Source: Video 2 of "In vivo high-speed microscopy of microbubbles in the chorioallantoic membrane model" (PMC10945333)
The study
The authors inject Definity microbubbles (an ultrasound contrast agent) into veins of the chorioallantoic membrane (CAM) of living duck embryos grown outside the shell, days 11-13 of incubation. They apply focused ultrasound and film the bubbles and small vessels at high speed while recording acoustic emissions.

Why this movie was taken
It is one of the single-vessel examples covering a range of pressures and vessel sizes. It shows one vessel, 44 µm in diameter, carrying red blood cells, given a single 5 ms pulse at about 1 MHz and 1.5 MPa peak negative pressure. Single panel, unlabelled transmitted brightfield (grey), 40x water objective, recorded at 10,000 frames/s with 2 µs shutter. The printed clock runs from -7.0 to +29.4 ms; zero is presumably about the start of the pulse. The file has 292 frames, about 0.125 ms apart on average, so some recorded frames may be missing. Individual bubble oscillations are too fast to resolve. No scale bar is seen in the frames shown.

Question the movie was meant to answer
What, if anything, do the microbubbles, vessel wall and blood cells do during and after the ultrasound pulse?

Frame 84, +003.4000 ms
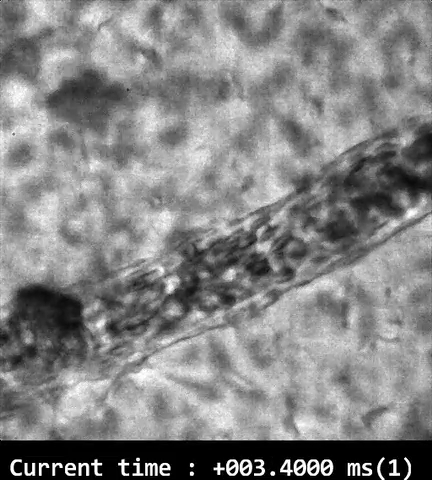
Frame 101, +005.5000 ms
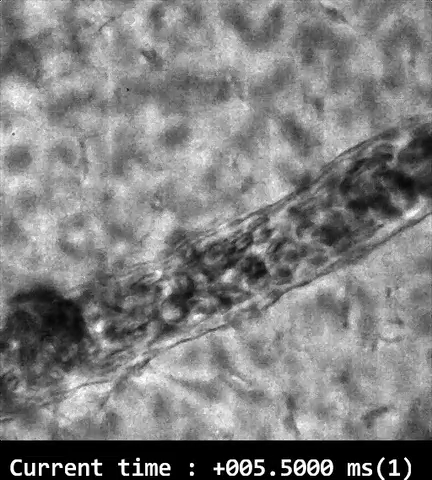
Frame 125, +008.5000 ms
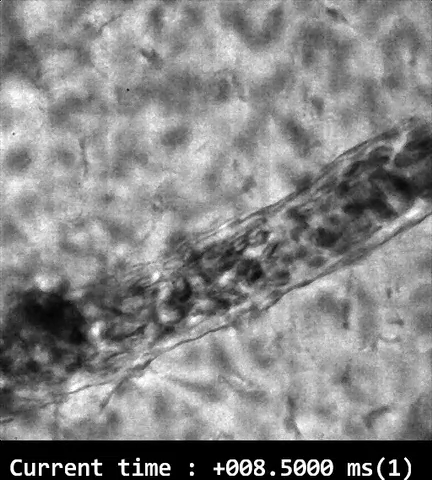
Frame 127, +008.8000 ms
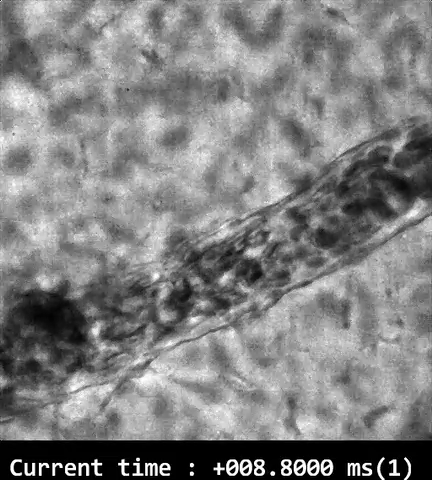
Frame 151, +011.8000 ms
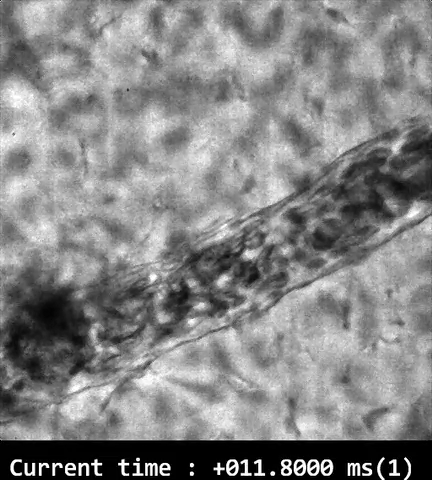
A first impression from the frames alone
The damaged segment is a lasting sink, but only the downstream side changes its flow. Seen: for more than 20 ms after the expected pulse end, blood converges from both sides. Downstream cells run backward, slowing from about 2-3 mm/s to about 0.7 mm/s. Upstream cells return to 0.6-0.7 mm/s, no faster than before the pulse. Inference: a simple low-pressure leak should also speed up the upstream inflow. The asymmetry suggests that jammed cells on the upstream face offset the extra pressure drop, that upstream flow is set by resistance elsewhere, or that the backflow is partly elastic refilling of space vacated by gas. Summing the displacements in the notes gives roughly 45 µm of blood column. In a 44 µm lumen, and assuming plug flow, that is several tens of picolitres, which seems more than the small patch visible outside. Some blood may leave out of plane, into vacated gas volume, or through an unseen branch.

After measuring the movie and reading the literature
Torn vessel keeps drawing blood back from downstream
In one movie of a duck-embryo vessel torn by an ultrasound-driven bubble, blood just beyond the tear keeps running backwards into it until filming ends at 29 ms, although the paper calls the reversal brief, while blood arriving from upstream soon returns to about its earlier speed.

Limits first: the late asymmetry is seen in full in 1 of 5 quantified movies, and the tests that would explain it (depth-resolved tracking, pressure, a full heartbeat) cannot be run on this file.

What is seen. A bubble leaves a 44 µm vessel near the left edge. Before ultrasound, all visible blood drifts toward lower left at about 0.5 mm/s. After the pulse starts, the short downstream piece runs backwards to the lesion, slowing from 1.6 mm/s at 5-7 ms to 0.5 mm/s at 19-29 ms, and is still reversed when filming ends (kymographs). Tissue drift is 2-3 pixels against 44. Only about 20 µm of this side is in view, and cells nearest the lesion are almost still late on.

Upstream cells surge about tenfold at onset, slacken, surge again until about 3.6 ms, are 9-29% fast at 5-7 ms, 12-22% slow at 13-15 ms, and within about 8% of their earlier speed at the end. 'Only downstream' is thus right late, and only roughly.

This qualifies the paper, which calls this reversal brief and recovered and draws one upstream-side arrow at 2.5 and 3 ms. Downstream it had not recovered by 29 ms; the authors' 1 s recording is not available.

Other movies. Backflow past the pulse appears in 3 of 4 (S3, S4, briefly S5); S1 reverses for 0.4 ms at most. The full asymmetry appears in 0 of 4. S5 is partly alike, with upstream normal and downstream slowed but forward. S4 does what the reader expected of a leak: upstream rises about twelvefold. S3 upstream also rises.

Cause, all inferred. A leak need not raise upstream flow if most resistance lies upstream, as in a venule; here downstream would need under about a tenth of it. But upstream's dip below its earlier speed does not fit a purely resistive leak. Jamming has partial support, since cells slow to half speed before the lesion, but that slowing fades by 29 ms and out-of-plane flow looks the same. Elastic refilling fits a decay of 14 ± 5 ms with a floor not distinguishable from zero, and S3 shows decaying reversal with no extravasation in its legend. A leak probably contributes: darkness and cell-like shapes spread outside the wall, though focus change was not excluded. The volume mismatch is weak: at most 40-50 pL in, perhaps 13-30 pL visible.

Convergence on damage is already in the source (Figure 5). What is left is a corrected description of one movie and an unexplained asymmetry with n of one.

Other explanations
1. Jammed cells on the upstream face. For: speed halves within about 50 px of the lesion, slowest on the upper wall. Against: flow farther up stays near baseline, the slow zone recovers to 0.9 px/ms by 29 ms, and out-of-plane flow would look the same. 30% as main cause; untested.
2. Purely elastic refilling. For: tau 14 ms, floor compatible with zero; S3 and S5 reversals decay and recover. Against: outside darkness keeps growing and speed is level at 19-29 ms. 25%.
3. Heartbeat phase masking an upstream increase. Speed falls before the pulse, dips at 13-15 ms and rises again; less than one heartbeat is filmed. 20% as contributor; cannot be tested here.
4. Unseen branch or local eddy at the left edge. Only about 45 px visible; the inner raw window is still late on, but all lateral bands reverse. 15%.
5. Drift or focus as the source of backflow: drift is under a tenth of the displacement. Under 3%.

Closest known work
Nearest: PMC10945333 (source, opened). Same: convergence of blood on the damage and flow reversal, plotted in Fig 5 for another vessel. Left as new: in S2 the downstream reversal lasts to the end of the movie, unlike the legend, with upstream near its earlier speed (one movie).
PMC9800738 (opened, passages): same approach in tumour vessels; flow reversals in disrupted vessels and in connected up- and downstream ones; no two-sided millisecond measurement in passages read.
PMC3197572 (opened, passages): laser rupture of single cortical arterioles; bleeding limited by clotting, nearby capillary speed down 20%; no early two-sided flow in passages read.
PMC8445961 (not opened, listing only): venous puncture thrombus structure.
Searches 29-33 and 37 found nothing closer, but cover only titles and abstracts of open papers.

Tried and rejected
Drift as source of backflow: rejected. 'Only downstream changes': rejected during the pulse; upstream surges about tenfold at onset. Asymmetry as a rule: rejected, S4 upstream rises from about 0.6 to 7 px/ms after itself reversing at first (-9 to -17 px/ms in the upper and middle bands nearest the lesion), and S3's upstream window rises from 1.1 to 3.8. Volume paradox: not upheld; estimates agree within a factor of about 2-4 given assumed depth. Lasting flow floor: not established. Lower-wall side branch: no steady flow seen, tracking too coarse to exclude it. Not run: test of extravasate growth against focus change, heartbeat-scale flow (movie too short), depth-resolved tracking (single plane).

